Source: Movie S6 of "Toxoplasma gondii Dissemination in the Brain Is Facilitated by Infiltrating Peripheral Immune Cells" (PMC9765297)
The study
The authors implant a glass cranial window in living mice, infect them by intraperitoneal injection with the parasite Toxoplasma gondii, and use time-lapse two-photon microscopy to follow parasites and host cells in the brain during acute infection.

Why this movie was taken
It is part of the experiments on blood-derived immune cells. The mouse expresses eGFP-claudin-5, a tight junction protein fused to GFP under an endothelial promoter, so blood vessel walls appear green while the lumen is not obscured. Circulating hematopoietic cells were labelled by intravenous anti-CD45 antibody coupled to Alexa Fluor 488, given 24 h before imaging, so these cells are also green. The parasites (type II strain) express tdTomato and are red. Single panel, 8 days after infection, 1 frame per minute for 30 min. No clock or scale bar is visible in the first and last frames.

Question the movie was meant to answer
Where is the red parasite signal relative to the vessel and to any labelled immune cells, and do its position, shape or number, or those of the cells, change over time?

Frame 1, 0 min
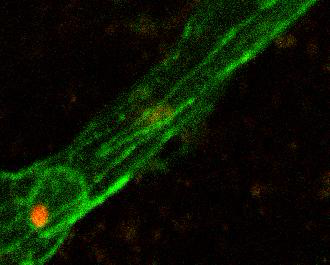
Endothelial cells line this brain vessel and seal to one another with tight junctions containing claudin-5, a basis of the blood-brain barrier. Here eGFP-claudin-5 traces their borders as strands running along the vessel, as expected of endothelial cells elongated with blood flow. *Toxoplasma* in the circulation must cross this layer to reach neurons. From other work, it may do so by infecting and lysing endothelial cells [PMC11708167], as free parasites, or possibly inside leukocytes [PMC6345933]. The experiment asks whether a parasite here moves, multiplies or associates with blood-derived CD45-labelled cells.

At day 8, one compact, oval tdTomato-positive body lies within the vessel's outline, at one edge of a rounded contour two to three parasite lengths across. It could be a single parasite or a small, unresolved group sharing a vacuole. One optical view cannot separate lumen, endothelial cytoplasm and the perivascular side of the wall.

The junctional strands look largely continuous, with no obvious gap at the parasite, though this does not test barrier leakage. The rounded contour could be the surface of a labelled leukocyte, since anti-CD45 shares the eGFP channel, or an endothelial border or branch opening; whether it stays fixed or moves past the strands should decide. No other cell is clearly identifiable as a leukocyte. Faint two-channel patches over the vessel and in the surrounding tissue are probably autofluorescence, not additional parasites.

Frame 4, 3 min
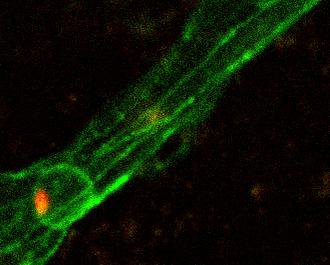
The tdTomato-positive parasite is shifting and turning along the trailing edge of the rounded contour, and the contour itself is starting to move along the vessel. Over the first two minutes the parasite travels by roughly half its length along the contour's inner edge, then nearly stalls. Its outline goes from nearly round to narrow and elongated, probably because a crescent-shaped tachyzoite, or a vacuole holding a few, has tilted. It is not dividing: one body remains, and replication takes hours.

The contour gains a clearer lower arc and nearly closes around a darker interior, with the parasite at its rear. Its lower rear rim moves forward by almost half a parasite length over three minutes and its front by about a sixth, while neighbouring claudin-5 strands hardly move. Tissue drift alone does not explain this, and a fixed branch opening would not slide. A CD45-labelled leukocyte carrying the parasite is therefore plausible, though a deforming infected endothelial cell could look similar.

In other work, free tachyzoites in a three-dimensional gel average about 0.6 micrometre per second [PMC3906025]. Half a body length in two minutes is far slower and fits better with a parasite carried or rocked inside a host cell.

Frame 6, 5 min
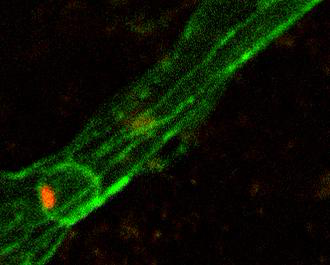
The parasite and the rounded contour around it advance together along the vessel, as expected if a host cell is crawling with *Toxoplasma* inside. Over two minutes the contour's leading edge, its rear and the tdTomato-positive body shift the same way by roughly a quarter to a third of the parasite's length, while the neighbouring claudin-5 strands stay in place. A fixed branch opening or endothelial border is unlikely to do this.

The parasite stays at the trailing side, beside a thin rear rim, and tilts slightly with the cell. The contour is more than twice the parasite's length, which suits a leukocyte, probably a CD45-labelled one adhering to the wall: a free cell in flowing blood would be swept away within a frame. Lumen versus perivascular position remains unresolved.

The faint two-channel patch farther along slides the opposite way, so it may be a moving autofluorescent cell rather than static background. The parasite remains a single body.

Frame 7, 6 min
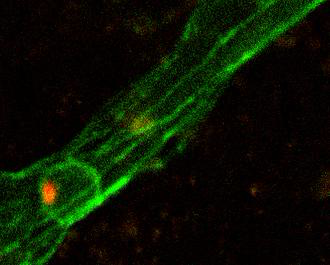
The parasite and its surrounding contour keep creeping along the vessel together, so slow carriage inside a crawling host cell still fits. Over this minute the contour's front and the tdTomato-positive body both advance by roughly one-seventh of the parasite's length, while the neighbouring claudin-5 strands hold position. The step is small enough to look like a pause by eye, but it continues the slow advance of the preceding minutes.

The parasite also slips sideways by about a tenth of its length, away from the bright lower junction, and loses most of its slight tilt. A small repositioning inside the host cell, probably as its cytoplasm shifts, would explain this extra movement.

The contour touches neighbouring strands at its upper side and along the bright lower junction, as a cell pressed against the wall would, so contact alone does not make it an endothelial border. An adherent CD45-labelled leukocyte remains the better reading, but the shared eGFP channel cannot prove it.

The parasite stays a single body, and the two-channel patch farther along barely moves.

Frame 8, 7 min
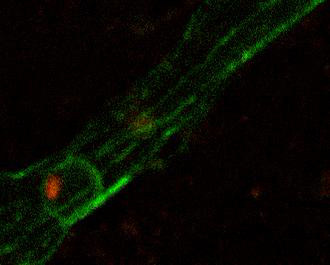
The parasite moves forward along the vessel faster than the contour around it, so it is shifting inside a host cell that continues its slow crawl. The tdTomato-positive body advances by about a quarter of its length, while the contour's leading edge moves less than half as far. Neighbouring claudin-5 strands, including the bright lower junction, stay in place, so tissue drift is an unlikely cause. The unequal steps could mean that cytoplasm at the rear of the cell, with its parasite, is being drawn toward the front, but this is a guess from small displacements.

The arc now looks more separate from the strand above it, although its lower end still meets the bright junction. An adherent CD45-labelled leukocyte gains some support but remains unproven.

The parasite stays a single, undivided body; all signals dim together, so its fainter tdTomato does not suggest damage.

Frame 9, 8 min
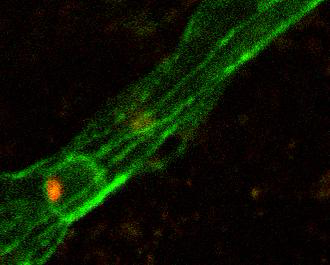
The parasite nearly stalls while the contour around it keeps advancing, so the host cell is crawling past its own cargo for a moment. The contour's front moves forward by about a sixth of the parasite's length as neighbouring claudin-5 strands keep their positions. The tdTomato-positive body shifts by only about a tenth of its length, toward the lower junction rather than along the vessel, and tilts slightly, still at the trailing side. After its larger step a minute earlier, this uneven progress suggests that the parasite is loosely held and pushed about by host cytoplasm.

The arc becomes broader and more angular near the bright lower junction. If this is a leukocyte, its front may be reshaping against the wall. A fainter strand inside the contour, parallel to the bright junction, may be the cell's own lower rim or an endothelial border overlapping it.

All signals brighten together and the parasite recovers with them, supporting my view that its earlier dimming was not damage. It remains one body, with no sign of exit or division.

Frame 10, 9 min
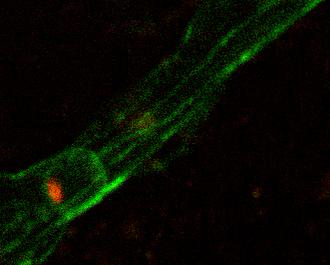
The probable host cell advances and bulges toward the opposite wall while the parasite stays almost in place and tilts. The contour's front moves forward by about a quarter of the parasite's length. Its upper side moves outward by about a third and now runs into the strand along the vessel's edge, so the cell appears to span most of the vessel's width. A leukocyte rounding up or pressing against the wall could look like this.

The tdTomato-positive body's centre shifts by less than a tenth of its length, while its long axis leans further by about twenty degrees and its outline narrows. A tachyzoite or small vacuole turning inside a host cell could do this.

The rear and lower rims look fainter, but all signals dim together, and the dark gap farther along the lower wall stays open. The bright lower junction shortens slightly, so a small focal shift may exaggerate the bulge. Since the front keeps sliding past fixed strands, touching the upper strand does not make the contour an endothelial border.

The parasite remains one body, and fading of the rear rim does not show that it has left a cell.

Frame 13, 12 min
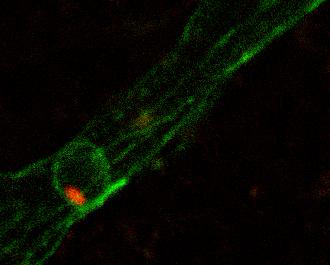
The parasite travels round the inside of a cell-like body with a nearly complete outline, which strengthens the case that a leukocyte is carrying it. The rear rim sharpens, so the closed ring, more than two parasite lengths across, stands out as surface CD45 on a rounded cell would look in one optical plane. An infected endothelial cell rounding up remains possible, but would have to slide past its neighbours.

The tdTomato-positive body moves about one length, fastest in the last minute, forward and from the trailing side toward the bright lower junction. It turns as it goes, staying aligned with the rim, so the host cell's interior is probably rotating slowly or its cytoplasm is pushing the parasite aside.

The ring's front continues its steady advance, by about a third of a parasite length over three minutes. Its rear advances faster, by half a length or slightly more, as if the cell is drawing in its rear as it crawls.

The parasite stays a single body, and the surrounding strands mostly hold position.

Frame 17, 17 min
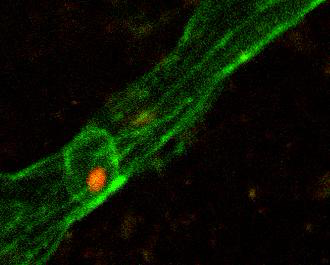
A host cell is most likely crawling along the vessel with *Toxoplasma* inside. The ring's front and upper rear advance steadily by about two-thirds and four-fifths of the parasite's length, while the claudin-5 strands and the end of the bright lower junction stay fixed. Its lower rear advances by only about a third, nearly all in the first minute, so that part of the cell is probably dragging on the wall. An endothelial border or branch opening would not normally slide past its neighbours like this, so a CD45-labelled leukocyte is clearly the best reading, although the shared eGFP channel still prevents proof.

The tdTomato-positive body moves about one length, roughly half of it relative to the ring, from the lower rear toward the front. Its long axis swings steadily through more than a right angle. That turn is opposite to what rolling along the lower wall would give, and too large for the distance covered to be simple rolling along the upper wall. Crawling with internal rotation or cytoplasmic flow fits better.

By 17 min the cell is taller and more angular, probably from reshaping. The parasite remains one body; its broader outline fits turning, not division. Lumen versus perivascular position is unresolved.

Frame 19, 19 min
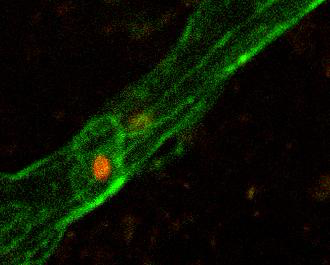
The host cell keeps crawling along the vessel, with *Toxoplasma* travelling inside it. The upper front and upper rear of the contour advance steadily by about half a parasite length over the two minutes, while the claudin-5 strands and bright lower junction hold position. This further supports a CD45-labelled leukocyte over an endothelial border, though the shared eGFP channel still prevents proof.

The lower rear barely moves and becomes diffuse, so the cell is probably stretching as its upper part leads and its rear drags on the wall. A darker, bounded zone now appears beside the parasite; it might be the nucleus, a membrane fold or an overlapping border.

The tdTomato-positive body also shifts about half its length, mostly in the first minute, moving forward and away from the lower junction. It turns slightly further in the same sense as before, consistent with continued internal rotation or cytoplasmic flow. It remains one body, without visible division or exit.

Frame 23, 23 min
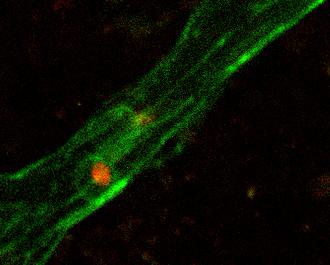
The probable host leukocyte becomes two-lobed: its upper part crawls on along the vessel while a smaller trailing part and *Toxoplasma* stay behind. Over four minutes the front and the upper rear of the contour both advance by nearly a parasite length, mostly by 22 min, as the claudin-5 strands hold position. The lower rear rim hardly moves until the last minute. At about 20–21 min the eGFP channel shows two rounded outlines with darker interiors, joined at a narrowing where the parasite sits. A leukocyte that polarizes as its rear drags on the wall could look like this; so could two closely pressed cells separating.

The tdTomato-positive body hardly moves until 21 min, then slips back toward the lower junction by about a quarter of its length in one minute. It ends shorter and rounder, as a tilting parasite or vacuole would, with no division visible.

A diffuse band now links the parasite's vicinity to the front, probably CD45-labelled membrane seen face-on as the cell flattens. The outline of the trailing lobe fades by 23 min, so the dark zone I noted at 19 min is more likely part of this lobe than a stable nucleus. Continued enclosure is less certain, but exit is not shown.

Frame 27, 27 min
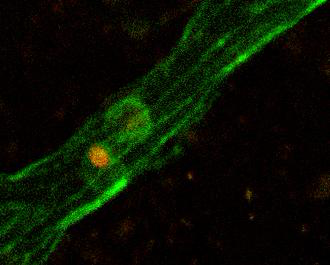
The front of the probable leukocyte rounds up while *Toxoplasma* remains behind it, so the two now look like partly separate compartments. The front almost pauses until 25 min, then speeds up, advancing by a little over half a parasite length over four minutes and curling into a nearly closed ring, while the claudin-5 strands hold position. The trailing compartment, which had been held against the wall, also moves again: its lower rear advances by about the same distance. The two-channel patch drifts slightly backward as the front sweeps past, and ends inside the ring. It could be autofluorescent material in that cell or something overlapping it.

The tdTomato-positive body moves across the vessel, away from the lower junction, by about three-quarters of its length, mostly after 25 min, and becomes rounder. A thin eGFP-channel rim borders it, and its signal becomes more mixed, probably through overlap with surrounding membrane as cell or focus shifts.

The band linking parasite and ring fades by 27 min. My 23 min picture of one two-lobed cell is therefore less secure: the parasite may occupy a trailing lobe or a second cell. Neither exit nor division is shown.

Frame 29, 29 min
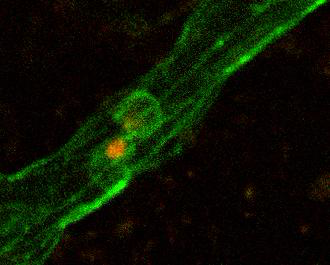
*Toxoplasma* now travels forward along the vessel behind the probable leukocyte ring, closing the gap between them. The tdTomato-positive body advances by more than four-fifths of its length, a little faster in the first minute, while the ring's front moves about half a parasite length and the claudin-5 strands stay fixed. The trailing compartment's lower rear moves only about a quarter of a length, so the parasite is also shifting toward the front of its own compartment. The ring's lower rear rim extends to meet the parasite, and an eGFP-channel loop now borders the parasite's front. A crawling cell drawing in its rear lobe could produce this, but so could a second, parasite-carrying cell following closely.

The two-channel patch stays nearly still as the ring slides past, passing from its front to its rear. This makes my 27 min suggestion of material carried in that cell less likely than overlap, unless the material is slipping rearward inside it.

The parasite's short long axis swings through roughly eighty degrees, apparently back against its earlier sense, although so round an outline makes the direction uncertain. A change of sense would suit jostling by host cytoplasm better than steady rotation. The parasite remains one body within the vessel outline, with no visible division or exit; lumen versus perivascular position is still unresolved.

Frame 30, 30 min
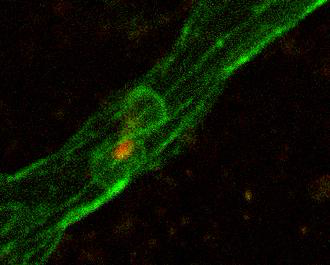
*Toxoplasma* keeps moving forward along the vessel inside the compartment that follows the leading leukocyte-like ring. The tdTomato-positive body advances by about a third of its length and elongates roughly along the vessel, as a turning parasite or small vacuole would. The eGFP-channel loop ahead of it also moves forward, while its diffuse rear hardly shifts, so the parasite now sits in a broader, faintly outlined compartment reaching the bright lower junction. Two touching rounded outlines suggest two cells, but both trace back to the single contour of 17–19 min: the ring continues its upper part and the trailing compartment its lower rear. One two-lobed cell, or two cells that overlapped from the start, fit equally well.

The ring's front advances by about a quarter of a parasite length and its rear opens, consistent with crawling. The two-channel patch stays nearly still between ring and parasite, again favouring overlap over cargo.

Across the 30 minutes the parasite remains one body within the vessel outline, without visible division or exit. Slow co-movement suggests carriage by a CD45-labelled leukocyte, but the shared eGFP channel and single optical view prove neither this nor crossing of the barrier.

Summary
Claudin-5-sealed endothelial cells form the brain vessel wall that *Toxoplasma* must pass to leave the blood. Throughout the movie, one tdTomato-positive body, a parasite or small vacuole, stays within the vessel outline and advances about four and a half to five of its own lengths, while the claudin-5 strands hold position. Free tachyzoites glide much faster in other work (about 0.6 µm per second in a gel, PMC3906025), so a host cell probably carries it. A rounded contour with the parasite at its rear slides past the fixed junctions from the first minutes, and its front covers almost the same total distance as the parasite. This best fits an adherent, crawling leukocyte. The front moves about a tenth of a parasite length per minute until 12 min, two to three times faster at 17–22 min, almost pauses at 22–25 min, then speeds up again. The parasite shifts and turns inside. From about 14 min the lower rear of the contour lags, and by 20–21 min there are two lobes with the parasite at the narrowing. By 27–30 min a ring leads and the parasite occupies a fainter compartment behind. Both trace back to the one earlier contour, so they could be two lobes of one cell or two cells that overlapped before.

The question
Partly. The parasite lies within the vessel's projected outline in every frame, inside or against a leukocyte-like contour, seen best at 2–17 min. Its position changes clearly (compare 0, 12, 23 and 30 min), and it turns and alternates between round and elongated outlines. It remains one body, with no visible division or exit. The probable host cell crawls, rounds and stretches, and one contour becomes two apparent compartments from about 20 min, so cell number is uncertain. In the paper's Movie S2, whose caption mentions no anti-CD45, a parasite-carrying cell moves along a similar vessel with no such ring. This suggests that the ring here is antibody label, but the imaging may differ. Proof is lacking, because claudin-5 shares the channel and leukocytes can pick up eGFP-claudin-5 from endothelium in another inflammation model (PMC5112695). One optical view does not separate lumen, endothelium and perivascular space. No barrier crossing is shown.

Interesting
1. The probable host cell nearly spans the vessel in this plane at 12 min and crawls slowly: if the parasite body is 5–7 µm long, roughly 1 µm per minute on average. Patrolling monocytes crawl at about 9–10 µm per minute in healthy vessels of other organs, and at about 1 µm per minute or less when confined in inflamed lung (PMC8485030). The cell could be wedged and impeding flow, or moving along the wall. Slow movement is fairly certain, obstruction is speculative. Far-red intravenous dextran and z-stacks would test flow and position.

2. The parasite swings through more than a right angle from 12 to 17 min, opposite to rolling along the lower wall, and apparently turns back at 27–29 min. Host cytoplasmic flow or parasite motility could cause this. I am fairly sure of the first turn, less sure of the second, and not of the cause. Faster volumetric imaging with a host nuclear label would help.

3. The contour divides into two touching compartments from about 20 min, after its lower rear stops moving for several minutes. This could be one leukocyte stretching as its rear sticks to the wall, or two clustered cells separating; parasite transfer between them is only a possibility. I am fairly sure that the rear stalls, but confidence in any of these causes is low. Anti-CD45 in a separate far-red channel, with sparsely labelled leukocytes and longer imaging, would distinguish these.

